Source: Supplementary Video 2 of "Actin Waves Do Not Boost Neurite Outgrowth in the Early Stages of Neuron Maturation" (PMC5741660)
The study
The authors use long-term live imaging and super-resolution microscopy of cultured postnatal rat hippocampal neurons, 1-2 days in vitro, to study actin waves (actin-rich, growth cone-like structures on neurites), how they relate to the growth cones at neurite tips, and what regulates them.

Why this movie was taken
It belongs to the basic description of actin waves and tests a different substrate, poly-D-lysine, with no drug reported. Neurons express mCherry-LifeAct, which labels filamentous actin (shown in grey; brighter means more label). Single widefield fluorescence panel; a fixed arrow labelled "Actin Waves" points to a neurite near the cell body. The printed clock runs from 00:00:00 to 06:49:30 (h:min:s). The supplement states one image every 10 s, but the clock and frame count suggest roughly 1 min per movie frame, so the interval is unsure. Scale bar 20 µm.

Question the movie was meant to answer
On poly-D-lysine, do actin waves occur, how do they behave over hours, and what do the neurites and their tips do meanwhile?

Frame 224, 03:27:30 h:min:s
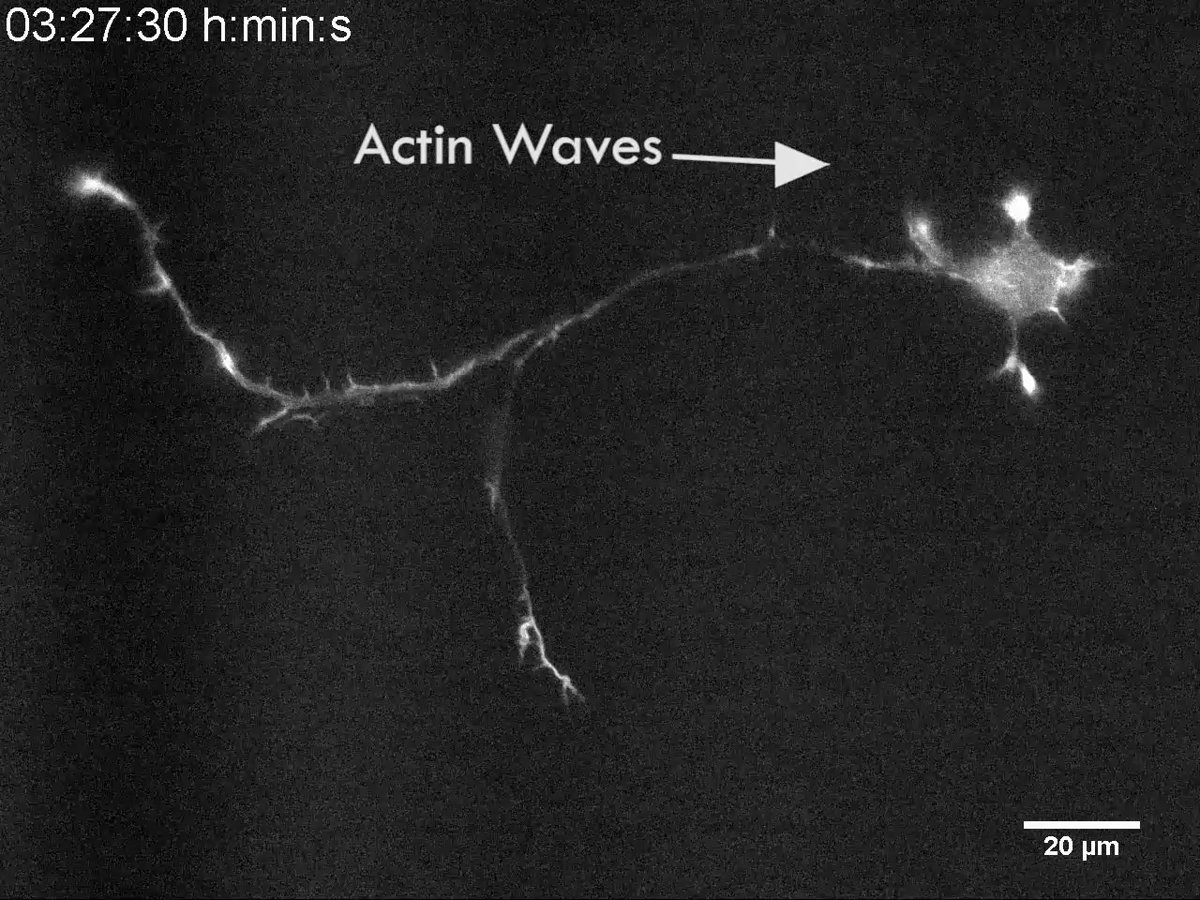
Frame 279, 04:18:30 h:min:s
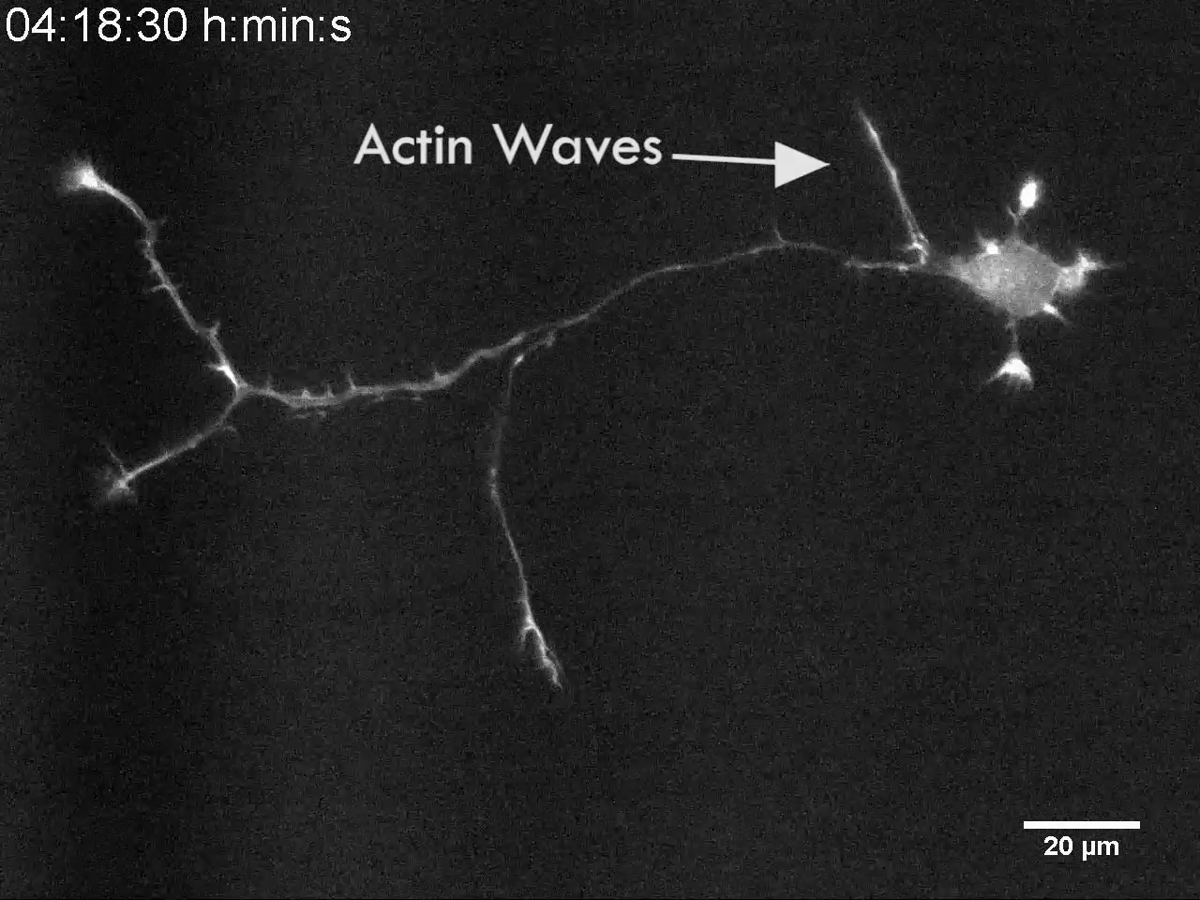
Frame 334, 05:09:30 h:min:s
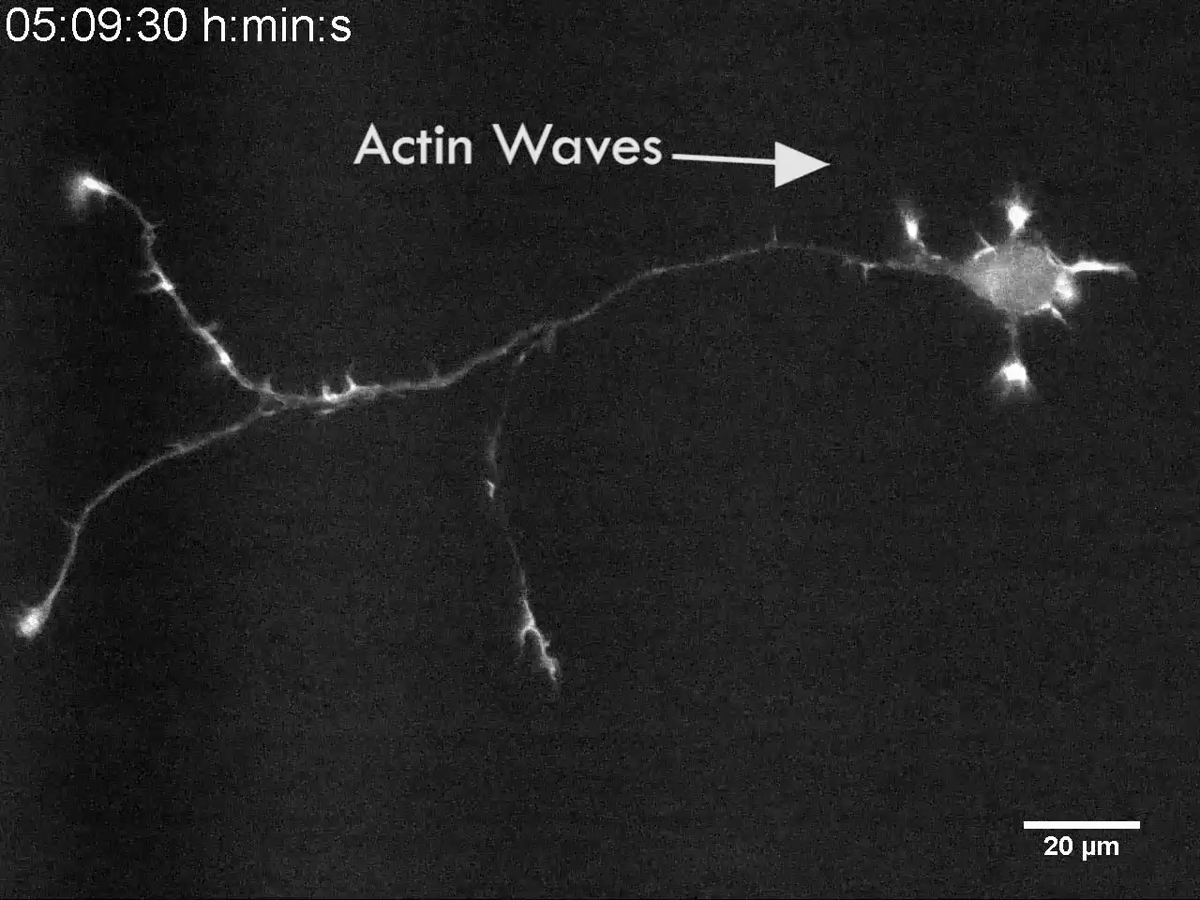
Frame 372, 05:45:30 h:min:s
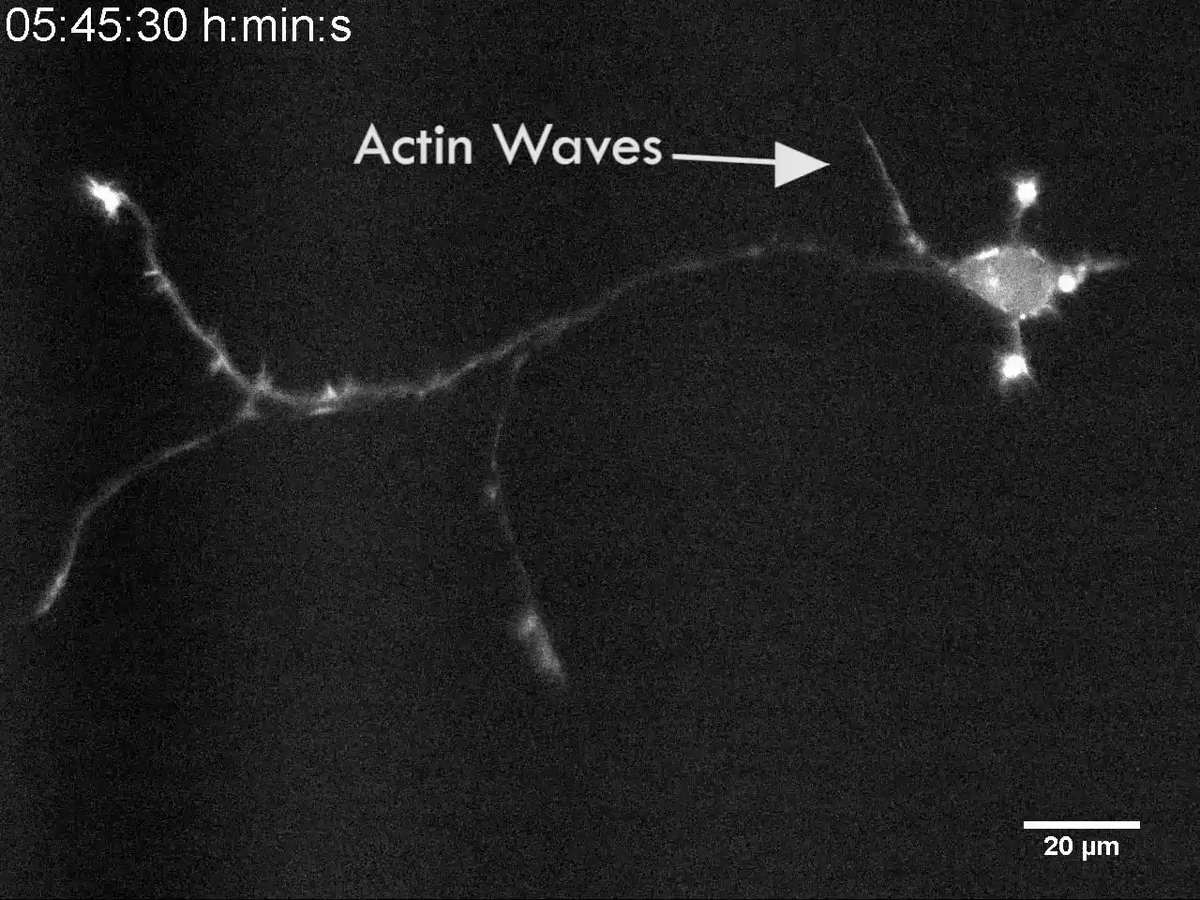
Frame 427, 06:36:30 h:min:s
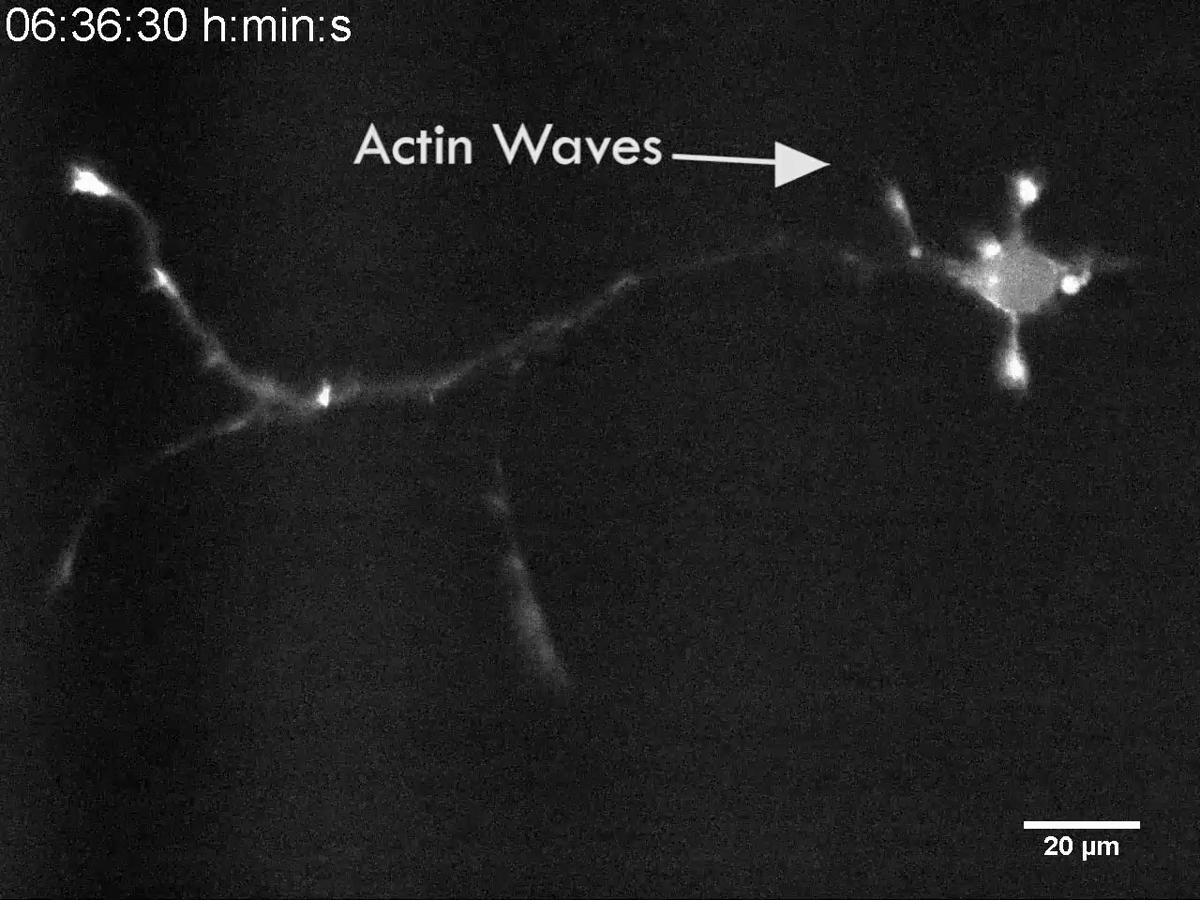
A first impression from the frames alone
One growth cone's actin body crosses a thread to a neighbouring process of the same cell, and the donor rebuilds its cap. Seen: a compact actin cap on its stalk (frame 302) leans toward the neighbour with thin threads between them (frame 315). By frames 327-334 the neighbour is a dense spike and the donor tip is low and small. By frames 340-353 the donor again carries a full cap. Threads between the two processes are already visible near frame 265, about 40 min before the transfer. Known: filopodial contact can guide growth cones, and actin waves are usually described as moving along one neurite. Inference: an actin network can migrate from one neurite to a sister neurite over a self-contact, while the donor regrows a cap within roughly 20 min. If real, minor neurites could exchange growth-cone material directly and not only through the soma.

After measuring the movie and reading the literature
A growth cone moves onto a neighbouring neurite
Once, in one young neuron, most of the bright actin body at the tip of a short process moved about 14 µm in roughly 7 minutes along a thin thread to the neighbouring process of the same cell, and the tip left behind rebuilt an actin cap within about 7 minutes.

First, the limits. This is one event in one cell. The movie has only an actin label in one plane, so joining of membranes, hand-over of material and the force that moved the body are untested. The signal balance that a transfer would need did not come out cleanly.

A young hippocampal neuron on poly-D-lysine carries short processes around its cell body, some with bright actin caps. At frames 311-312 a thin thread joins the upper cap to the process on its right. The cap leans, leaves its stalk and, at frames 316-319, sits between the two processes, with thread ahead and a fine tail behind. By 320-321 it has merged with the right-hand process. A kymograph shows one continuous streak. The body travels 14.3 µm in about 7 minutes with nearly unchanged signal, though it is partly saturated. Donor signal falls, gap signal peaks and recipient signal rises, in that order. Drift is small, and one frame is a duplicate.

A small tip stays behind, about 6.6 µm closer to the cell body. It rebuilds a cap near its old strength within about 7 minutes, earlier than the first reader thought.

Several results speak against the stronger reading. The recipient gains only about half of what the donor loses, and the summed signal swings too widely to serve as a balance. The recipient's later extension is temporary, and it was a long spike hours earlier without such an event. At frames 265-272 a similar thread touched the same neighbour and let go; so 1 of 2 contacts led to movement.

The account I keep is that a thread, probably a filopodium, linked the growth cone to a sister process and the actin body moved along that line. Towing of the neurite end by tension fits about as well as active crawling.

The other five movies gave no repeat, but sampled frames could have missed so brief an event. Video 1 shows a side cap shortening toward a wave at a shared fork, a different route. In the text, Figure 1 and supplement that I read, the paper follows waves and tips along single neurites and does not mention this; Figures 2-9 were not viewed. The nearest opened result is the paper's own growth cone merging with a wave on one neurite. What is left as possibly new is the sister neurite as destination and the quick regrowth of the donor cap. Searches were limited to open titles and abstracts, and older insect work on filopodium-led growth cones, recalled but not read, may already cover the motion.

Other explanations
Mechanisms that would each fit the described motion (not separated by the data):
a. Towing: tension in the thread pulled the neurite end sideways onto the neighbour, with no hand-over of material; about 45%. For: straight thread, donor 6.6 µm shorter afterwards. Against: the residual tip and stalk stay near their old lateral position.
b. Active crawling along the thread or the substrate under it, with the body joining or lying on the neighbour; about 35%.
Outside the best explanation:
c. Actin-wave-like front along a membrane bridge, without bulk movement; about 12%. For: wave-like speed (paper 2.2±0.4 µm/min). Against: a discrete body keeps its amount, and it starts at a tip.
d. Passing above or below the recipient, or processes of different cells; about 5%. No z-stack to exclude it; both processes meet the same soma in 2D.
e. Independent dimming and brightening; about 2%. The body is located in between and the streak is continuous.
f. Focus, drift, bleaching or splice; about 1%.

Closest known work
Nearest opened: PMC5741660 (source): growth cone moves toward and merges with an actin wave on the same neurite at similar speed. What is left as new: movement to a different process of the same cell along a thread, and regrowth of the donor cap.
PMC5372798 (opened in passages): waves shared among branches from the soma, tip retraction then growth; no direct neurite-to-neurite passage in those passages.
PMC12457675 (opened in passages): suggests that filopodia reaching adjacent ridges may pull a growth cone; different target.
PMC4805541 (not opened, search summary): waves go from cell body to tips among competing neurites.
PMC5478281 (not opened, search summary): axon shafts zipper through adhesion and tension.
Memory only, untested: insect pioneer growth cones advancing along one filopodium that touches a guidepost cell. If that holds, the motion is a known kind and only the sister-neurite target and donor regrowth are new.

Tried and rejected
Independent dimming and brightening: rejected. Drift, splice, focus step: rejected. Signal conservation between donor and recipient: came out against, or unusable, with fixed regions. Fresh assembly inferred from a higher later total: dropped, because totals were as high at 240-262. Recipient extension as a specific consequence: rejected, long spike also at frames 80-110. Contact as sufficient: rejected, 1 of 2 contacts. Video 1 event as repeat: rejected. Seven literature searches (checks without reads, and 38) found no match; they cover only openly licensed titles and abstracts.

